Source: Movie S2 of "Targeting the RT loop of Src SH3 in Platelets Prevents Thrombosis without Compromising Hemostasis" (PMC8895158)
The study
The authors look for ways to interfere with signalling from integrin αIIbβ3 through Src in platelets. They chose a compound, DCDBS84, by virtual screening against the RT loop of Src SH3, and test it on platelets in vitro and on clotting and bleeding in mice.

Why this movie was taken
It is the DCDBS84 (10 mg/kg) condition of a set of three, alongside a DMSO control and integrilin, an αIIbβ3 antagonist. An arteriole in the cremaster muscle of an anaesthetised C57BL/6 mouse is injured with a laser and filmed live. Green is labelled anti-CD41 (platelets); red is labelled anti-CD62P, P-selectin (activated platelets); both are overlaid on a grey transmitted-light view. Colour bars give the displayed intensity ranges. Single panel; printed clock from 0 to about 4 min 39 s, 400 frames, about 0.7 s apart. Scale bar 10 µm.

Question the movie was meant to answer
With DCDBS84 on board, how do platelets and activated platelets at the injured wall change over time, in amount, position and stability?

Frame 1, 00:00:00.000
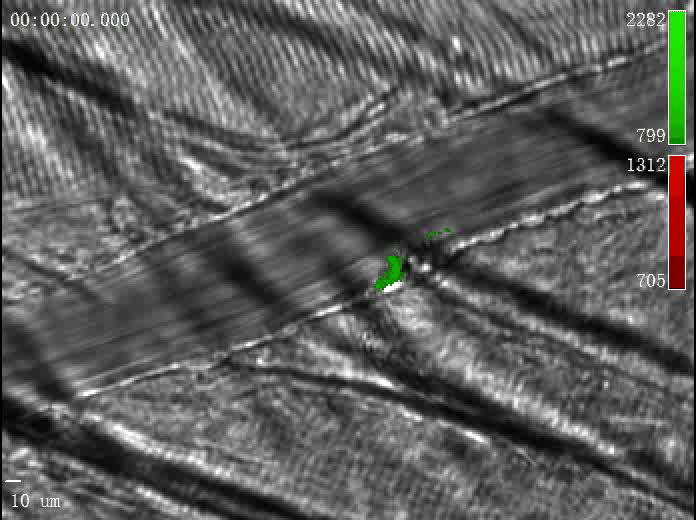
An arteriole carries fast-flowing blood through the cremaster muscle, its endothelium normally keeping platelets from sticking. Laser injury breaks that protection. From other work, platelets are then captured at the wall and activated by thrombin and other agonists, and they bind one another through fibrinogen bridging αIIbβ3. Ligand-bound αIIbβ3 signals through Src held at the β3 tail by its SH3 domain (PMC7759910), supporting spreading and stable adhesion, while strong stimulation makes platelets release α-granules and expose P-selectin. DCDBS84 is meant to disturb the integrin–Src step. The test is whether platelets still arrive, pack, activate and hold on against shear. Anti-CD41 binds the αIIb subunit itself, so it reports platelets whether resting or activated; CD62P marks those that have degranulated.

Platelets have already begun to accumulate: a compact CD41-positive cluster, about 30 µm long, sits against one wall and projects into the lumen, with a few faint flecks beside it that may be loosely held or passing platelets. Initial capture therefore occurs with the drug present. No CD62P rises above the display threshold, so degranulation is absent or still too weak to show. Streaks along the lumen indicate that blood is still flowing, and the small cluster leaves most of the channel open. Lengths follow the printed bar, which may overstate them about twofold: it makes the neighbouring muscle's striations 6 µm apart, against 2-2.5 µm for sarcomeres in another mouse muscle (PMC4879144).

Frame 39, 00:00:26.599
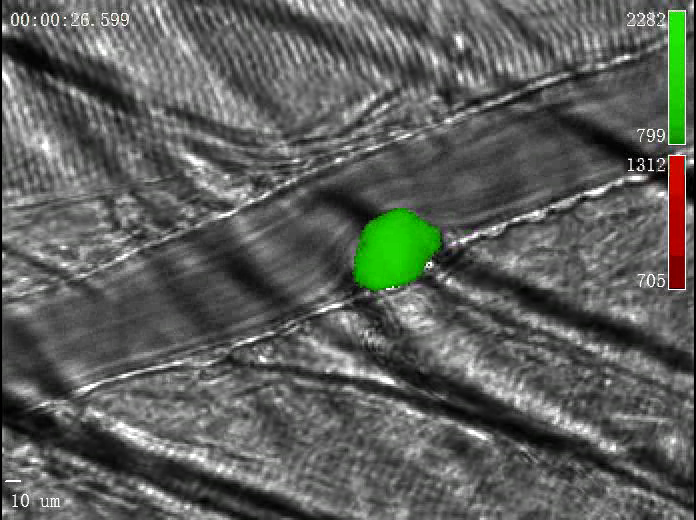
Platelets are now recruiting one another faster than flow removes them, so the wall-bound cluster has grown into a dome about 65 µm long and nearly 50 µm tall that fills roughly half the lumen's width. Most of this growth came in the first 10-13 s, after which the body enlarged more slowly. DCDBS84 therefore leaves early capture and platelet-platelet cohesion largely working here, though only the control can show whether they are reduced.

The outer platelets hold less firmly. A tail of some 30 µm streamed from one side along the wall by 13 s, was gone at 17 s, had re-formed by 22 s and is gone again, while the body stayed anchored. The tail probably points downstream, where loosely tethered platelets collect in slower flow and then break away, although some may have been drawn back into the mass. Blood still streams around the dome.

CD62P remains below threshold, so accumulation is running ahead of detectable α-granule release. That lag alone does not establish a drug effect.

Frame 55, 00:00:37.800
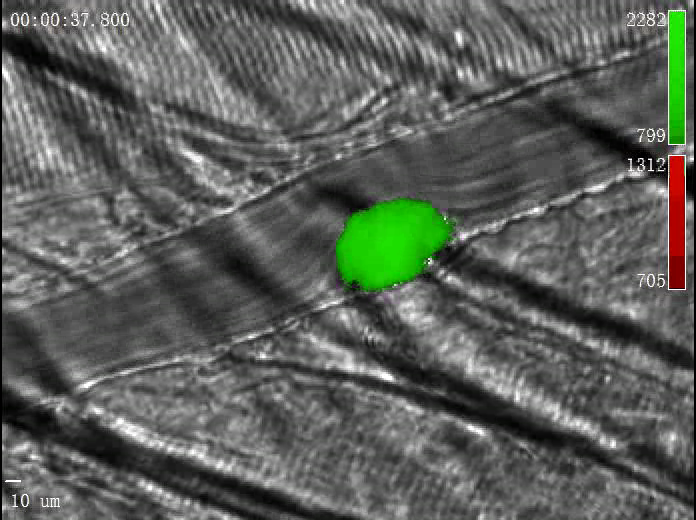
Platelet recruitment is again outpacing loss. The thrombus has gone from about 65 to 80 µm along its long axis, and its projected area is up by roughly half, so the slowdown seen earlier was not a plateau. Growth came in steps: one shoulder drew out into a point along the wall by 30 s, the opposite flank extended by 32 s, and the crown then thickened until the mass spanned about 60% of the lumen.

The base stayed at the injury while both flanks grew, which fits new platelets adding to the surface better than the whole mass sliding. No long tail streams away now, so the added platelets are being held, at least for these 11 s. Probably enough αIIbβ3 is still binding fibrinogen to join them despite DCDBS84, though loose packing would look much the same in this projection.

Blood still streams through the narrowed channel, where local shear is probably rising. CD62P remains below threshold, so even this larger mass shows no detectable α-granule release.

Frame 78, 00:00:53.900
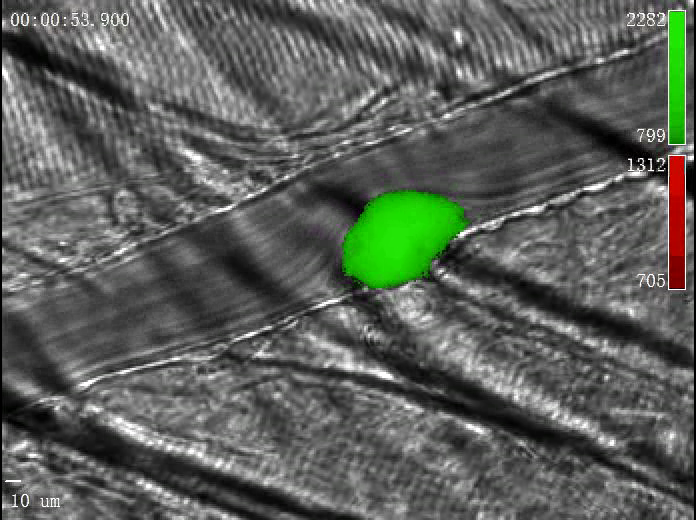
Platelet gain has just tipped into loss. Recruitment led until about 51 s, as the crown rose some 8 µm further into the lumen and the CD41-positive area grew by roughly a quarter. At about 52 s the downstream-looking flank stretched some 10 µm further along the wall, and the mass then lost about an eighth of its area within 1.5 s, with that flank partly shortened and the opposite flank drawn in by about 5 µm. The crown has settled by only a few micrometres since its peak.

This asymmetry suggests that shear is pushing loosely bound surface platelets toward the tapering, probably downstream, side. Some may also have broken away, although no detached clump is visible, and compaction or a small shift of the vessel could contribute. The base stays at the injury, so attachment there outlasts the changes at the crown. Weak outer cohesion would fit impaired αIIbβ3-Src signalling, but untreated thrombi also shed platelets from their shells.

CD62P is still below threshold at 54 s, so α-granule release remains undetected even as the thrombus approaches its limit for now.

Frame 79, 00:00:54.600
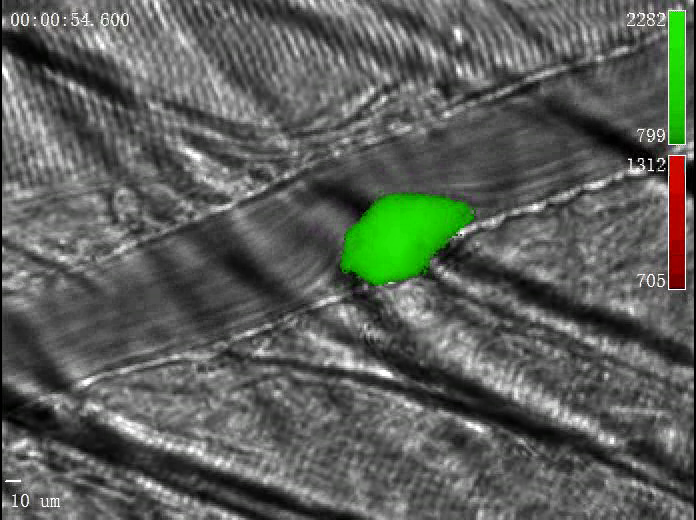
The outer platelets are still yielding to flow while the core holds. In 0.7 s the tapered flank moved about 4-5 µm further along the wall and its lumen-facing shoulder flattened, but the opposite edge and the attachment at the injury barely moved. The crown dropped by only 1-2 µm, close to the slight shift of the surrounding muscle.

The CD41-positive area fell by about 5%, continuing the loss of the preceding second, so recruitment is not keeping pace. Shear is probably dragging weakly joined shell platelets downstream and removing a few, although a pulse of flow that bends or compresses the mass could look the same. No clump separates, so whatever leaves goes singly or in groups too small to see, and most of the bonds between these platelets, presumably αIIbβ3-fibrinogen, are stretching or re-forming without giving way. CD62P remains below threshold.

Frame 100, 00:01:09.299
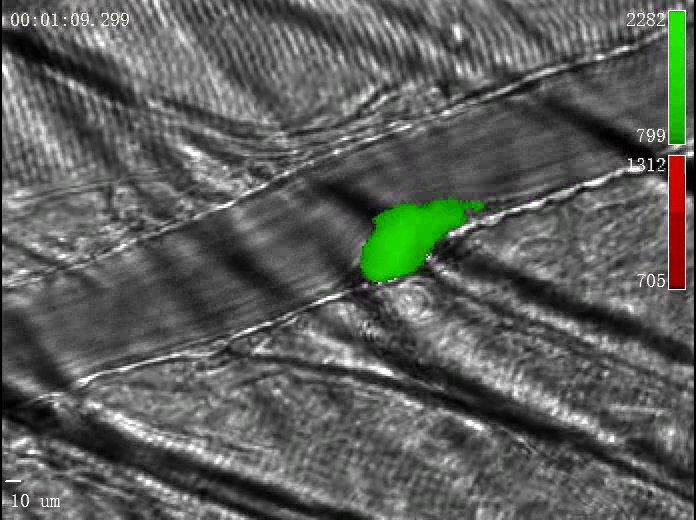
The balance has tipped to loss: shear is stripping outer platelets faster than capture replaces them. By 57 s the crown had dropped and the upstream edge drawn in. The CD41-positive area is now down by roughly a third, more than the slight tissue shift explains, although compaction may contribute.

Platelets leave through the tapered flank. They were drawn along the wall into a streamer by 59 s, which frayed into separate flecks at 61-62 s and shortened by 64 s. A thicker streamer then grew until 68.6 s, reaching some 40 µm beyond the body, and was gone 0.7 s later, with about a quarter of the CD41-positive area; only a ragged stub remains. This repeated stretching and loss makes that side very probably downstream, and the stretching at 54 s now looks like part of the shedding. Losing so much so fast fits a string of platelets parting from the body together.

The core stays anchored at the injury, so its adhesion outlasts shell cohesion. Weak αIIbβ3-Src signalling could leave shell platelets poorly joined, but so could the normal fading of agonists away from the wall. CD62P remains below threshold, so the loss is not accompanied by detectable α-granule release.

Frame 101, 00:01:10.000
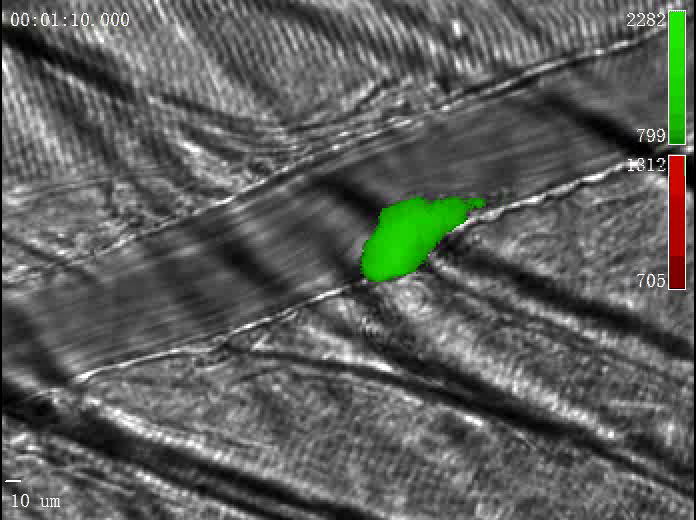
The thrombus is in a brief lull: over these 0.7 s, platelets are neither added nor shed in amounts that can be resolved. The crown sits about 3 µm higher, but the neighbouring muscle shifted by a similar amount in the same direction, so this is tissue movement rather than renewed recruitment. The CD41-positive area is nearly unchanged, the core remains at the injury, and the ragged downstream stub persists without lengthening or releasing a visible clump.

The pause suggests that the platelets left after the last streamer frayed are, for now, joined well enough to resist the flow still passing over them. Shedding therefore looks episodic, probably because weakly bound platelets must collect before drag pulls them free. So short an interval cannot show that the thrombus has stabilised, or separate a DCDBS84 effect from normal shell turnover. CD62P is still below threshold.

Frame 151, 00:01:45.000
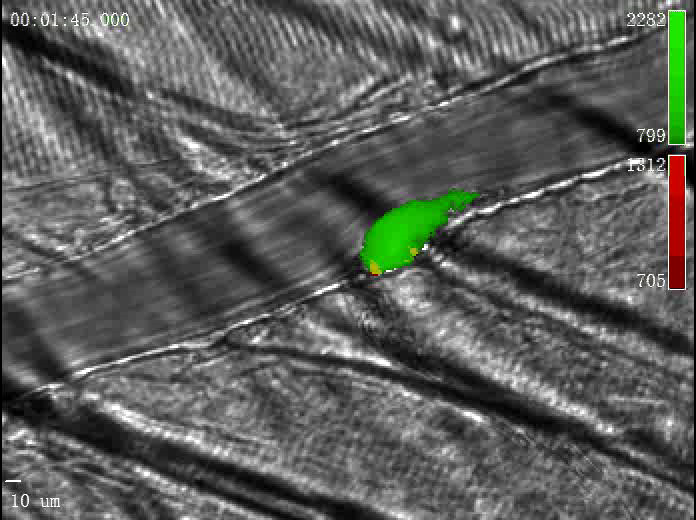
Two things are now separating: the platelets at the injury are becoming strongly activated while the shell goes through another round of growth and loss. After the lull, one more streamer stretched downstream and was lost by 75 s; capture then led, and the crown and upstream flank swelled until the CD41-positive area was about half again larger by 88 s. The mass shrank to about half that peak by 102 s, partly as further streamers stretched and parted at 98-102 s, and is now a slim body with a downstream taper, smaller than at 70 s.

CD62P first crosses threshold at about 78 s, at two spots some 25-30 µm apart along the wall-side base. They persist and become clearer as the shell thins, so this is not flicker. Degranulation next to the wall fits high local thrombin, as in the core-and-shell pattern known from other laser injuries, and suggests DCDBS84 does not abolish α-granule release. Activated endothelium also exposes P-selectin and could contribute, especially where signal reaches the CD41 edge. The CD62P-negative shell remains the part flow removes, whether through weakened αIIbβ3-Src signalling or normal turnover.

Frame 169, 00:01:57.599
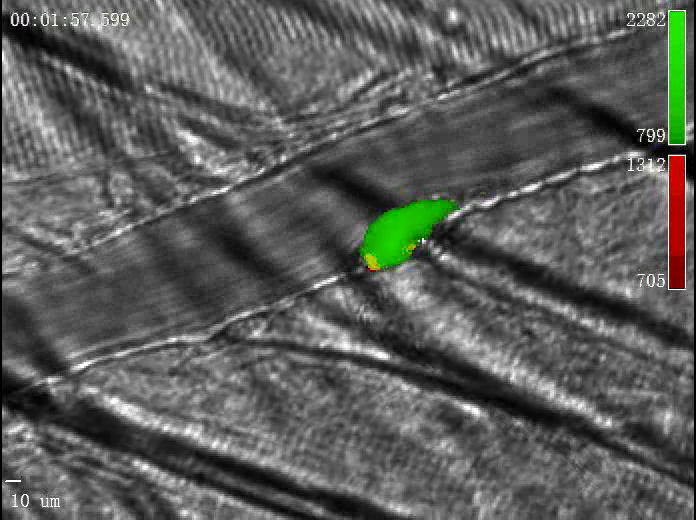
The thrombus is settling into a smaller, steadier core after shedding one more piece of its shell. The downstream taper pulled free within 0.7 s: at 105.7 s it lay in the lumen as a clump about 20 µm across, separate from the body and CD62P-negative, and by 106.4 s it had gone. This is direct evidence of embolisation of shell platelets, in the direction the streamers had pointed. After that only faint flecks appeared beyond the tip, probably single platelets or small groups detaching or passing, while the body kept nearly the same outline with slight thinning. Its length has fallen from about 90 to 72 µm, mostly through losing that taper. Unlike the earlier cycles, no thick streamer or swollen crown re-formed in these 12 s, so recruitment probably no longer exceeds removal, perhaps as agonist supply to the surface wanes.

CD62P persists at both wall-side spots. The upstream one has grown by about a third and the other is still small, so strong activation is sustained locally without reaching the interior. The platelets that remain are therefore mostly below the CD62P threshold yet hold against flow: detectable degranulation is not required for retention here. Whether DCDBS84 limits this spread needs the DMSO comparison.

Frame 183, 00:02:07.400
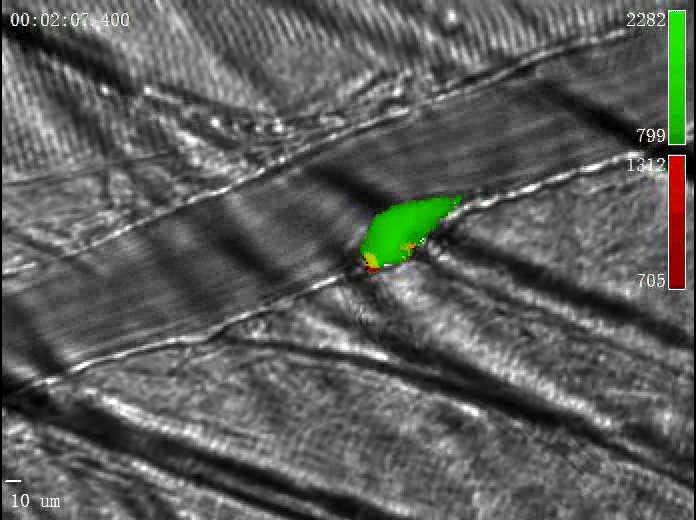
The thrombus is in near balance: its core holds while a few platelets at the downstream end are still exchanged with the blood. The tip lengthened from about 119 s, and at 120.4 s a small CD41-positive piece lay just beyond it, clearly separate, and was gone in the next frame. By 122.5 s the tip formed a small narrow-necked knob raised off the wall; this was lost by 123 s, and a new taper had grown by 126-127 s. Shedding in small pieces is therefore seen, though the knob itself may have folded back. This is the earlier shell cycle on a smaller scale, and the regrowing tip shows that capture has not stopped. Overall CD41-positive area is little changed.

CD62P stays confined to the wall-side base. The downstream spot has stretched slightly into a strip along the wall, and the upstream one sometimes reaches past the CD41 edge, but that rim flickers. The signal there could come from activated endothelium or from platelets too thinly layered to pass the CD41 threshold. Degranulation is thus persisting and creeping along the base without clearly spreading toward the lumen, consistent with an agonist gradient from the wall, with or without an effect of DCDBS84.

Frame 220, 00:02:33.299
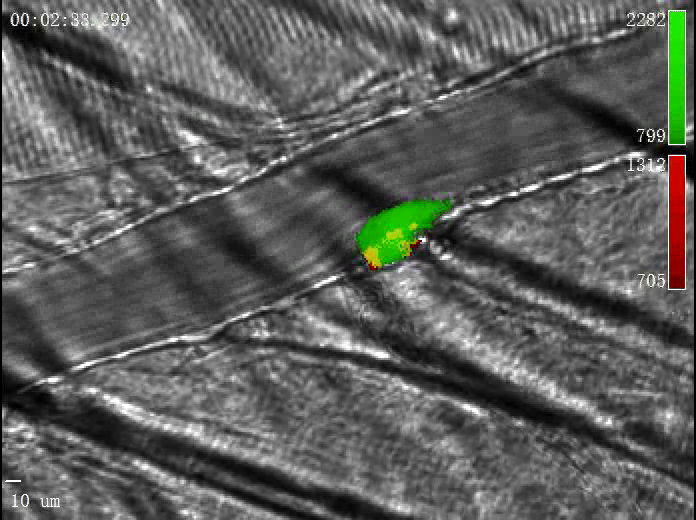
Strong platelet activation is now spreading beyond the wall-side base into the body of the thrombus, even as its shell sheds a large embolus. CD62P appears in the interior as faint specks at about 135 s, is distinct by 140 s, and then persists and enlarges into a patchy band roughly 15-20 µm from the wall. The upstream spot broadens too. Probably thrombin and released ADP are retained among packed platelets, pushing resident cells to release α-granules. Slow antibody penetration, or activated platelets or endothelium on the curved wall seen in projection, could also contribute. α-Granule release therefore continues with DCDBS84 present, though its extent needs the control.

The crown bulged at 138 s, was pulled downstream at 138.6 s, and at 139.3 s a rounded, CD62P-negative clump about 20 µm across lay beyond the tip on a thin strand of flecks; it was gone at 140 s. Shear had drawn it out and torn it from the shell within about 1.5 s. The shell then partly rebuilt, with a spur on the crown at 143 s and thinner tails at 147 and 150 s, so the CD41-positive area falls only modestly overall. The CD62P-positive region stays put throughout, supporting a stable core beneath an exchangeable shell.

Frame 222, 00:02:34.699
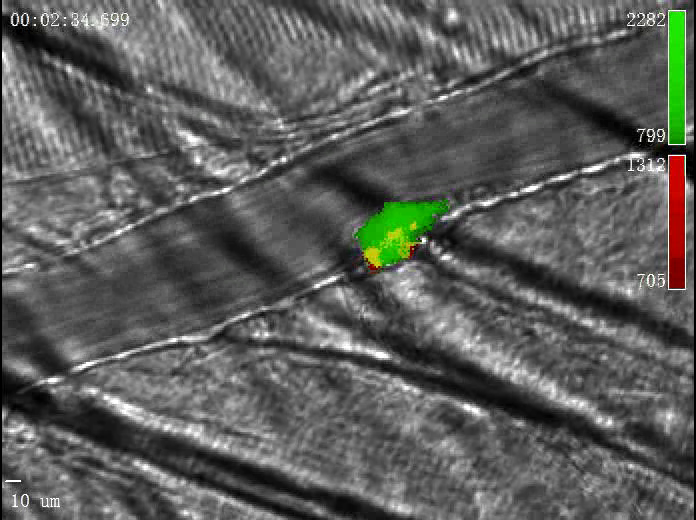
The thrombus is essentially holding steady over these 1.4 s: the core stays attached at the injury, and only the platelets at its lumen-facing surface rearrange slightly. The rounded crown flattens by 2-3 µm and its upstream shoulder becomes a blunt corner, while the downstream tip keeps its reach and the CD41-positive area barely changes. This suggests that shear is shifting loosely joined shell platelets, with no clear recruitment or shedding. One or two newly captured cells at the shoulder could look similar, and the unusually straight upper edge may partly reflect thresholding, so I would not read much into its shape.

CD62P persists at both wall-side spots and in the inner patchy band, with differences no larger than flicker. Its fixed position while the surface shifts again supports degranulated platelets being part of the stable core. This interval is too short to judge whether activation is still spreading or how DCDBS84 affects it.

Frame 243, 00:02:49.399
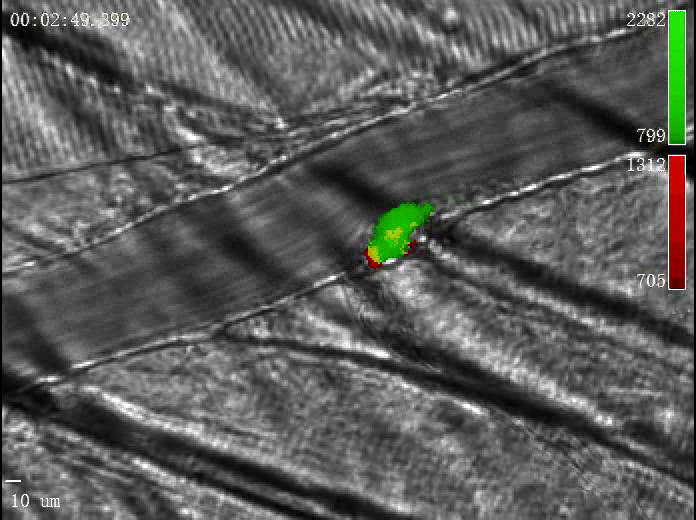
Flow is again removing platelets faster than capture replaces them, trimming the thrombus toward its core. The upstream shoulder drew in within about 2 s as the downstream tip lengthened into a streamer by 157.5 s. By 158.2 s the end of that streamer was breaking from the body as a ragged strand, and it was gone 0.7 s later, with about an eighth of the CD41-positive area. Shear therefore dragged shell platelets downstream and pulled them free. Slower thinning followed. The CD41-positive area is now down by roughly a third, its length about 50-55 µm, and only faint flecks trail beyond the tip, probably loosely held or passing platelets.

CD62P persists at the wall, where the upstream spot now extends clearly past the CD41 edge, from thinly layered activated platelets or endothelium. The inner band shrank to a central patch at 162.4 s, when CD62P-positive area halved within one 0.7 s frame while CD41 receded all round its outline and nothing left the body. A small fall in signal relative to threshold explains that better than departure of degranulated platelets, and the central patch has begun to enlarge again since. Weak αIIbβ3-Src signalling could favour the shell loss, but normal shell turnover could too.

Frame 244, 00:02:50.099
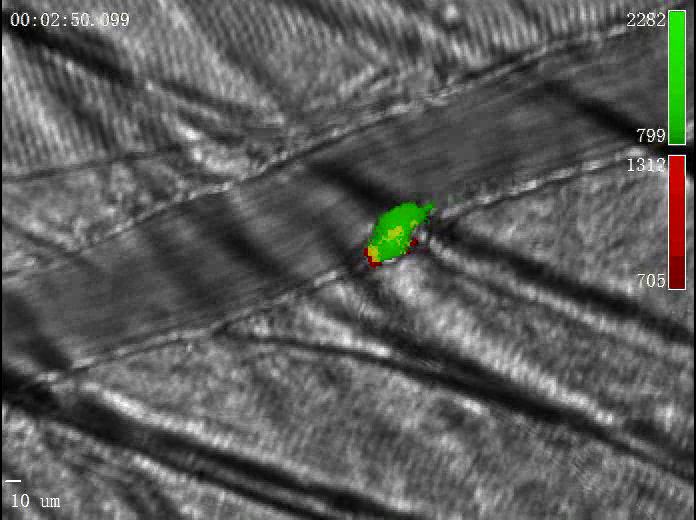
The thrombus is holding steady: over these 0.7 s the remaining platelets stay bound at the injury, with no resolvable recruitment or shedding. The CD41-positive outline is nearly unchanged. Only the downstream tip looks slightly narrower and about 1-2 µm longer, with faint flecks still trailing beyond it. Shear may be drawing a few loosely joined platelets into that point, but the change is close to frame-to-frame flicker and no clump separates.

CD62P persists at both wall-side spots and in the central patch, with a total area that does not change. The small differences in these signals are not meaningful, especially as the vessel wall has softened slightly in focus. The pause fits the slowed loss since about 162 s, with bonds among the remaining platelets, probably αIIbβ3-fibrinogen, resisting drag despite DCDBS84. It is too brief to show lasting stability.

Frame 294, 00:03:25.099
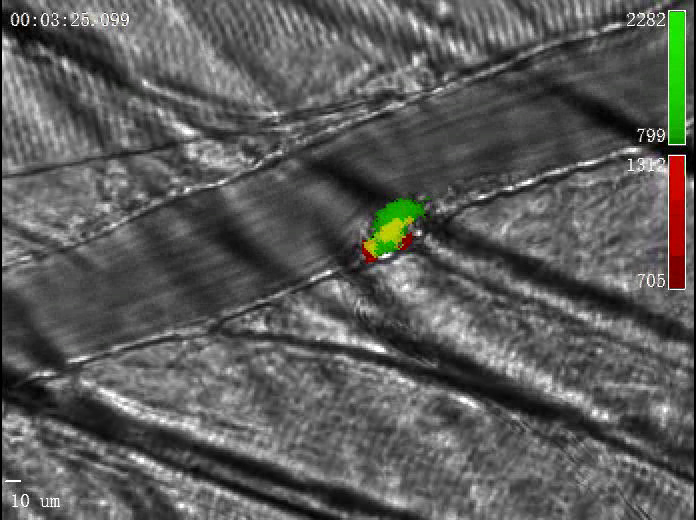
The thrombus is changing mainly from within: resident platelets keep degranulating while the remaining shell thins slowly. The central CD62P patch enlarges steadily from the start of this interval to form a continuous zone roughly 20-25 µm long that reaches toward the upstream wall spot by about 185 s; signal along the wall also broadens, and total CD62P-positive area rises by about three quarters. CD41 does not expand with it. Its outline shrinks by about a tenth and its crown dims, so activation of platelets already held there explains this better than new recruitment. Thrombin and ADP retained between packed platelets could drive it, although continuing antibody entry, focus change or endothelial P-selectin at the wall may contribute.

No thick streamer re-forms. The small downstream point persists to about 199 s and is then blunted, suggesting limited shell loss. The CD62P zone grows at the same site the patch already held, which supports a retained, activating core. With DCDBS84 present, degranulation and core adhesion continue; the fading shell could reflect weaker αIIbβ3-Src signalling or normal turnover.

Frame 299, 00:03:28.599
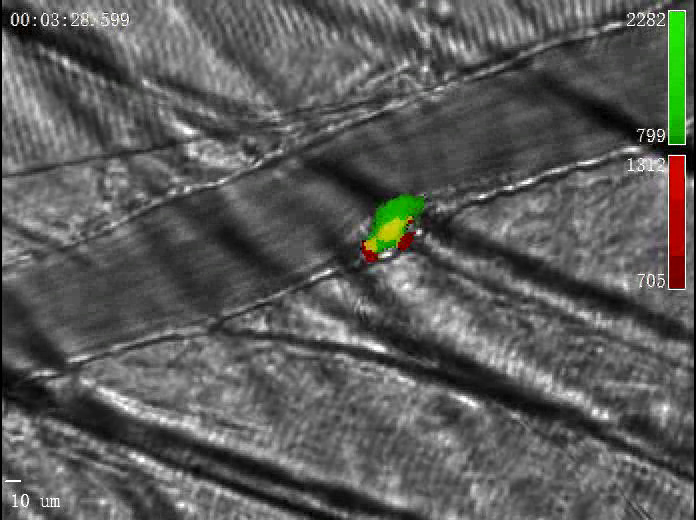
The thrombus is holding: over these 3.5 s the retained platelets stay bound at the injury, with no resolvable recruitment or shedding. The CD41-positive body keeps nearly the same extent. Its crown is slightly reshaped and its downstream corner a little sharper, but no streamer forms and no clump separates, while streaks in the lumen show that blood is still flowing past. Bonds among these platelets, probably αIIbβ3-fibrinogen, are therefore resisting drag despite DCDBS84, although the smaller mass also probably meets less drag than the earlier dome did.

CD62P persists in the central zone and at both wall-side spots, so the degranulated platelets there remain in place. The downstream spot looks larger at the end, and CD41 along the base recedes slightly, but both fluctuate over these seconds, so neither establishes further activation or local platelet loss. The gradual spread of degranulation seen before is too slow to judge over this interval.

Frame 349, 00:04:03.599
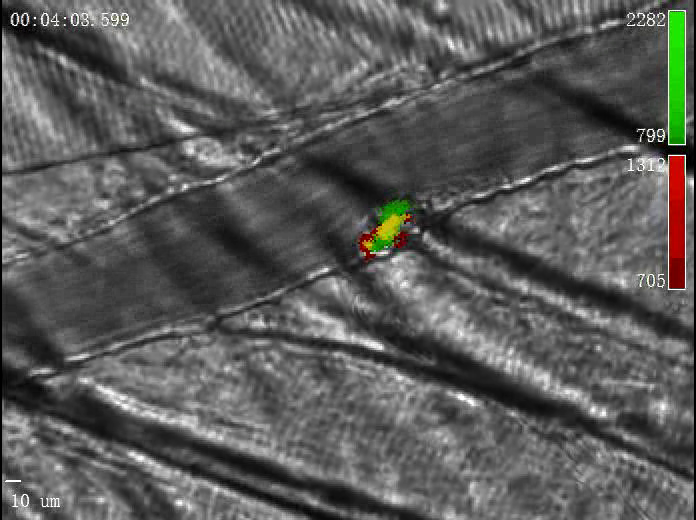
Resident platelets keep degranulating in place until about 234 s, and then both markers step down together. Up to then CD62P broadens by about a fifth and the central zone merges with the upstream wall spot, while the CD41-positive body thins by less than a tenth. This extends the earlier view of platelets degranulating without new recruitment.

At 235 s, within a single 0.7 s frame, CD41-positive and CD62P-positive areas each fall by about a quarter, as the tissue jolts by about a micrometre. The CD41 outline recedes on its wall side as well as at the crown, no streamer or clump leaves, and both areas then level off near the new value, apart from a slow further thinning of CD41. Flow would strip the CD62P-negative crown first and over many frames, and platelets rarely take back exposed P-selectin this fast. A fall of both signals toward threshold, through a slight focus change, is therefore likelier than shedding, although some real loss cannot be excluded.

CD62P is left as a narrower central band with ragged wall spots. The core still holds at the injury with DCDBS84 present.

